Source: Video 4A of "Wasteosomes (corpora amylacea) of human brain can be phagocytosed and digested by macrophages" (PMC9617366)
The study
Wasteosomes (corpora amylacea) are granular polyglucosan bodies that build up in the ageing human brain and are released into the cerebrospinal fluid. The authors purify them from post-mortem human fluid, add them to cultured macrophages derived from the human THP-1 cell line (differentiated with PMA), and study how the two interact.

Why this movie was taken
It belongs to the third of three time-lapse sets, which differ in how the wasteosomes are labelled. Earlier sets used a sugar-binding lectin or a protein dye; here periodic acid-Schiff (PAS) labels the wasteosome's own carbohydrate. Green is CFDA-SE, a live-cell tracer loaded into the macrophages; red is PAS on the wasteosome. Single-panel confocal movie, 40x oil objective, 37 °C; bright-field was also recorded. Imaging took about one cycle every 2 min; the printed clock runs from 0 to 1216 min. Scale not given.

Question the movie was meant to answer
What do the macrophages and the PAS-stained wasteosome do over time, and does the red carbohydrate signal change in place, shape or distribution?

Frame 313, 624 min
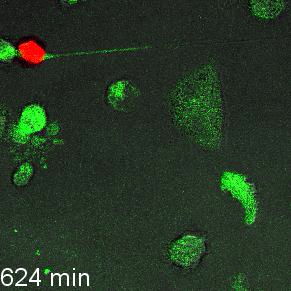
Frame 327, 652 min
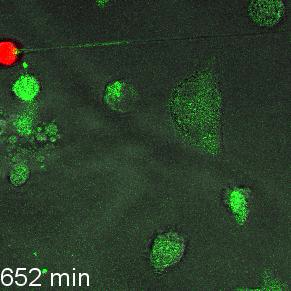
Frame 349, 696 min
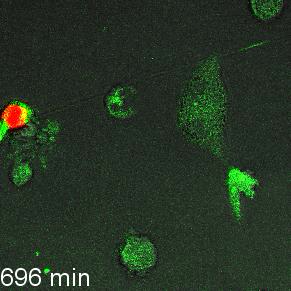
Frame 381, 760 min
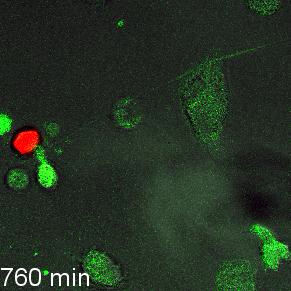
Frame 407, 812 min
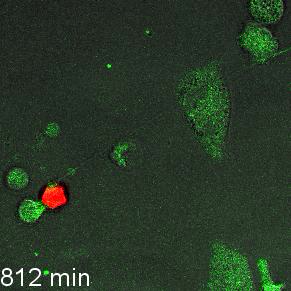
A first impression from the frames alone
A thread laid by the first macrophage stays on the wasteosome after that cell is lost and is finally reeled into the macrophage then holding the particle. Seen: the thread trails the first macrophage before capture (about 476 min) and runs from the particle's far side during towing. That cell leaves view after 632 min and another bright body takes the particle by 660 min. A thread still reaches the particle at 812 to 868 min. At 880 to 912 min it loses its far end and collapses into a thick process of the current holder. Known: retraction fibres and membrane tethers normally belong to one cell. Inference: either the first macrophage never really let go (two cells sharing the particle, or the same cell returning), or a second cell inherited another cell's tether across the particle by adhesion or fusion. The second would mean a particle can splice the membranes of two macrophages. Cell identity is not continuous in view, so this is a puzzle and not a demonstration.

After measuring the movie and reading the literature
Taut thread on towed particle recoils into macrophage
In one filmed event, a taut thread trailing from a macrophage stays with the brain waste particle it tows for about six hours, then its far end comes free and snaps back as a green blob into the cell holding the particle; it is most simply that cell's own tail, but the cell could not be followed throughout.

What could not be tested comes first. Whether the cell that finally holds the particle is the one that made the thread is unresolved: the first macrophage is out of view from about 640 min, and brightness does not separate the candidates. This is one event in one movie, absent from five others sampled, a weak negative because their bright field is faint.

The thread itself is real. Bright field shows it behind the first macrophage in 8 of 9 frames at 476-508 min. While the cell tows the particle, it leaves the particle's far side in 12 of 12 sampled frames at 552-640 min. During handover it is faint: both channels agree in only 2 of 6 frames, though it looks continuous by eye. Its far part then stands out in 23 of 24 frames at 692-876 min and falls to background in 10 of 10 after 884 min. It sweeps across the field with the particle, so it is not laid on the floor, but it is kinked at times. A single off-field anchor is suggested by selected lines and weakened by unselected fits and by a 15 px shift after 844 min.

The first reader's account of the handover needs changing. The bright cell that reaches the particle at 660 min is not the later holder: at 708-764 min both are visible at once. The holder appears at 708 min where an uncoloured outline lay at 692-704 min. I infer, at about 55%, that this is the first macrophage returning to focus, never having let go.

At 876 min a green blob appears on the thread at the right edge, reaches the middle of the field by 888 min at about 12 px/min, then shortens at about 3 px/min into a process that merges with the holder by 916 min. The towed particle moved about 3 px/min, at most about 5.5. A tail whose stuck foot comes free would look like this. The mechanism is untested, and a small cell or fragment drawn in remains possible, since the green complex is larger afterwards.

The paper prints the end of this event in Fig. 4A from 880 min as an initial lamellipodium from a distant macrophage. The particle had been towed since 500 min, so 'initial' does not fit; this is the firmest result. Tethers during cargo exchange are known (PMC6746390), and retraction fibres are common. Joining of two cells' membranes across a particle is not shown.

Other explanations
A) Two cells share the particle: the thread is cell 1's, the later holder is another cell or a lobe of the bright cell, and the recoiling end merely lands on it or joins it. For: identity gap; the particle lies between two green lobes at about 1196-1216 min; sharing seen in Video 2A. Against: cell 1 must be lost unseen. About 25%.
B) The blob at 876 min is a separate small cell or fragment drawn along the thread (near the paper's 'distant macrophage shrinks over the wasteosome'). For: blob at least 374 px at the cut edge, 268 px at 888 min, near a small cell; the green complex later reaches 1000-1275 px against 490-670 before. Against: faster than the towed particle; no separate body afterwards; green near the holder rises before the blob arrives (103k to 129k at 868-876 min), so focus or spreading contributes. About 13%.
C) The late thread was newly made by the holder. For: near segment unmeasured at 696-760 min; anchor shift after 844 min. Against: far segment present in 23 of 24 sampled frames at 692-876 min and similar line at 660-692 by eye. About 5%.
D) Debris fibre or artefact. Against: two channels, green content, recoil. About 2%.

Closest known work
Nearest opened: PMC9617366 (source), same thread at 880-900 min, read as a first lamellipodium; what is left as new is its earlier history and the recoil of its far end. PMC6746390 (opened, tether passages): neutrophil-to-macrophage shuttling of fungal spores with drawn-out tethers before, during or after transfer; there different cell types, engulfed spores, in vivo, tether between donor and recipient; here an unengulfed large particle and a tether to an off-field end. Not opened, abstracts only: PMC5561213 (macrophage nanotubes), PMC11473597 and PMC9786993 (retraction fibres of migrating cells), PMC3522597 (over-long tails), PMC3791455 (macrophage filopodia hooking bacteria). None of these abstracts describes a tail passed across a particle to another cell; ten searches are no proof of absence.

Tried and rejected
Brightness to identify the holder: ranges overlap. Integrated green to test for added cell content: it changes before the blob arrives. Near-particle score at 696-760 min: fails, so no evidence either way. Automatic line fits at 524, 568, 588 and 608 min locked on to other things; these and several usable lines (552, 560, 576, 624, 692, 772 min) were left out of the hand-selected anchor fit, so a common anchor is only suggestive. Broad-cell edge: median did not move. Cannot be run here: mosaic labelling, other Z sections, wider field.

